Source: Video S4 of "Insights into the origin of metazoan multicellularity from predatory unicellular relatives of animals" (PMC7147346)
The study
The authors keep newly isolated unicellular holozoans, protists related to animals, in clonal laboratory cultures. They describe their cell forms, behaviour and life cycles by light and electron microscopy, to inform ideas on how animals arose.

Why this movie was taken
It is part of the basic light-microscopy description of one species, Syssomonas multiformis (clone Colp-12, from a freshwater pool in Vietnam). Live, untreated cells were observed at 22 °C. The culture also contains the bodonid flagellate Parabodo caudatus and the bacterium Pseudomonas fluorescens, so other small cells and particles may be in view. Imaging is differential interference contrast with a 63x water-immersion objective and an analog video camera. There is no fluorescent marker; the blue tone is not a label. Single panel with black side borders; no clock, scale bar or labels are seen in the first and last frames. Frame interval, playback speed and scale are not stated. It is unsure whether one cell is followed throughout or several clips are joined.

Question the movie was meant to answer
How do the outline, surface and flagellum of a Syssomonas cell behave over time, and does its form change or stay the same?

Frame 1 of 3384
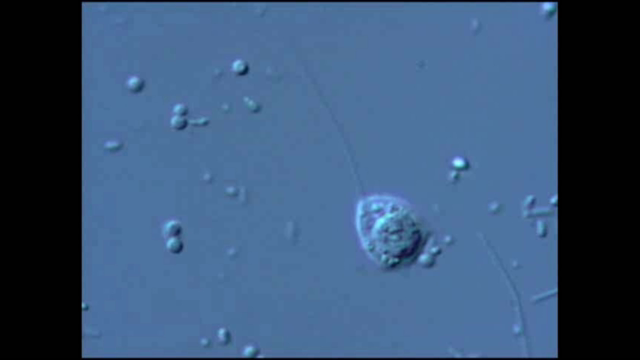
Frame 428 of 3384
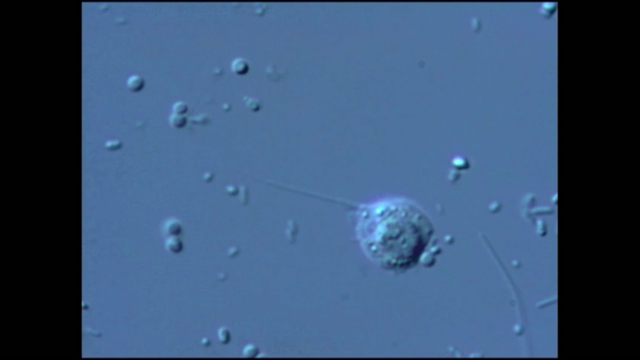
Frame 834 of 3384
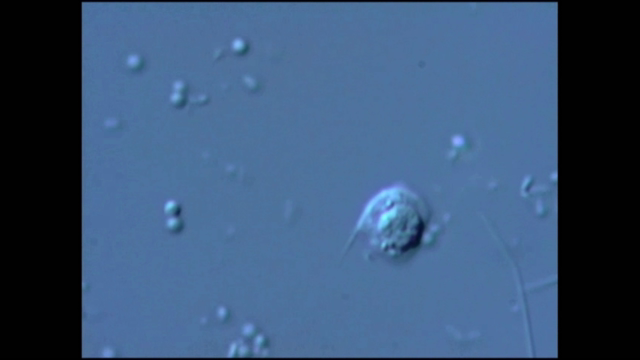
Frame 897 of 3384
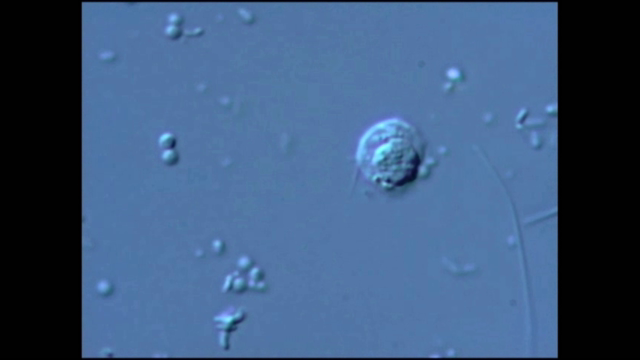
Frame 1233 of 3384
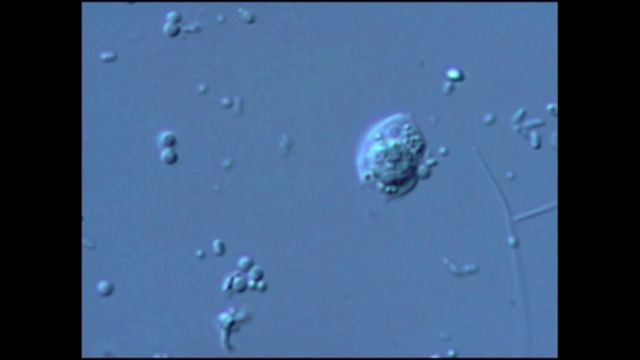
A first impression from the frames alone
Retraction and convolution may be one winding process: both flagella sweep one way and come to leave the margin tangentially. The titles treat these as separate modes, and my summary said the first flagellum shortens without circling. Seen: after an initial small reverse swing (to about frame 290), the first flagellum turns steadily by roughly 150 degrees to frame 897, its exit point creeps along the margin, and by 834 it leaves almost tangentially. The second sweeps nearly 290 degrees and also leaves nearly tangentially at 2126-2222. Geometry: about 30 um of flagellum makes roughly one ring of about 9-10 um diameter, which fits beneath a 13 um cell. In the first cell the shift of the exit point explains only about 8-9 um of a loss of over 20 um, so the rest must be coiled more tightly, drawn inside or dismantled. Established: wrap-around flagellar retraction is known in chytrid zoospores, so a similar route in a unicellular holozoan would be worth comparing. Inference: both cells reel the axoneme round the body, and differ mainly in whether it lies under or inside the membrane.

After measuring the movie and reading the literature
Two withdrawn flagella swing round while shortening
In 2 of 2 filmed cells of a single-celled relative of animals that withdrew their swimming tail, the tail swung round the body while it shortened by roughly one body radius per radian, as if wound in; but one of the two had already lost about a third of the missing length before that swing, and the winding itself is not seen.

Two things first. The tests that would decide the first reader's idea, seeing the axoneme in or under the cell during withdrawal and following a mark along it, cannot be made on these movies. And the one sharp prediction that could be tested, that all shortening in the first cell goes with the sweep, came out against: about 10 of its 28 µm vanish between frames 7 and 301, before the forward sweep. Defocus or tilt may explain some of this.

What remains is real but narrow. Video S4 shows three flagellum losses. In both withdrawals (2 of 2) the flagellum swings one way round the cell as it shortens; in the third it is discarded and stays separate. The first cell turns 146 degrees from frame 301 to 823, the second about 275. On screen the senses are opposite. Tangency is partial, 33-61 degrees of tilt late on against 90 for a true tangent, and it falls again in the first cell.

A rod wound on a drum loses one radius per radian. The slopes are 7.7 µm per radian in the first cell after frame 301 and 6.2 in the second to frame 1705, beside cell radii near 7 µm. Both quantities drift with time, so this alone is weak. Stronger is a burst in the second cell: in 30 frames it turned 54 degrees and lost 7.3 µm, both about ten times faster than before. Other intervals do not keep step, and points were placed by eye, not blind. Granules in the second cell do not rotate with the sweep; the first cell's test is blind for one stretch. In the first cell the flagellum finally runs on into a bright band along the cell edge.

The authors already say the second mode ends in a spiral inside the cell, and Fig. 3e shows a retracted axoneme curved under the membrane, Fig. 3d a flagellum along the outside. Neither picture is tied to a live route. In Naegleria, folding and slow retraction coexist as separate mechanisms; in a chytrid the withdrawn cilium ends coiled inside.

No other opened movie holds a withdrawal, and S5 shows the first cell again. So a curved late phase in the 'stretched' mode is likely in one cell, while a single mechanism for both modes is an inference from two cells and more likely wrong than right.

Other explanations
1) Cell 1: straight entry and deep coiling throughout, with a drifting base. For: 36% of the loss before the forward sweep; tilt falling late; the authors' wording. Against: the slope from frame 301 and the marginal band. 0.3. A straight first phase followed by a curved one is part of the favoured account.
2) Body rotation carries the flagellum. Against: no granule rotation in cell 2, with a working control. Cell 2: 0.02. Cell 1: 0.07, because the focus change blinds part of the test.
3) Disassembly from the tip with a swing. No landmark to exclude it. Against: the joint burst in cell 2 and the intact internal axoneme in Fig. 3e. 0.1.
4) Defocus or tilt mimicking shortening. Focus changes near frame 470 in cell 1; cell 2 fades at 1603-1650 and returns. Full explanation 0.03; contributor to the early 10 µm, plausible.
5) Two different mechanisms that both produce a sweep. Not excluded by any measurement: 0.5.
These overlap and do not sum to one.

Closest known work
Nearest: PMC7147346 (source, opened). Same: convolution and spiral retraction in this species, and a curved internal axoneme. Left as new: the measured sweeps and slopes, the moving exit point in the 'stretched' mode, and the suggestion that this mode also has a curved phase.
PMC12659703 (opened): chytrid Rhizoclosmatium; the retracted cilium lies coiled inside the cell. Different organism; no external sweep in passages read.
PMC11772885 (opened): Naegleria; flagella fold onto the surface and fuse, or are slowly retracted near-orthogonally; several modes per organism. This precedent favours two separate mechanisms over one.
PMC8887899 (opened): chytrid retraction or detachment, with degradation of the internal flagellum.
PMC7895527 (opened): choanoflagellate flagellar retraction on confinement; no winding in passages read.
Cited there but not opened: Venard 2020, Koch 1968, Bloodgood 1974. A named wrap-around mode in chytrids is from memory and untested.

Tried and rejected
'All of cell 1's loss is winding': fails, 36% precedes the forward sweep. 'Both sweep the same way': on screen they are opposite. Strict tangency: overstated. Body rotation: rejected for cell 2, unresolved for part of cell 1. Automatic length tracing: jumped to captions and debris and was range-limited. Replication in S2, S3 and S5: none found. Steady interval-by-interval coupling of length and direction: not met in either cell (arithmetic on).

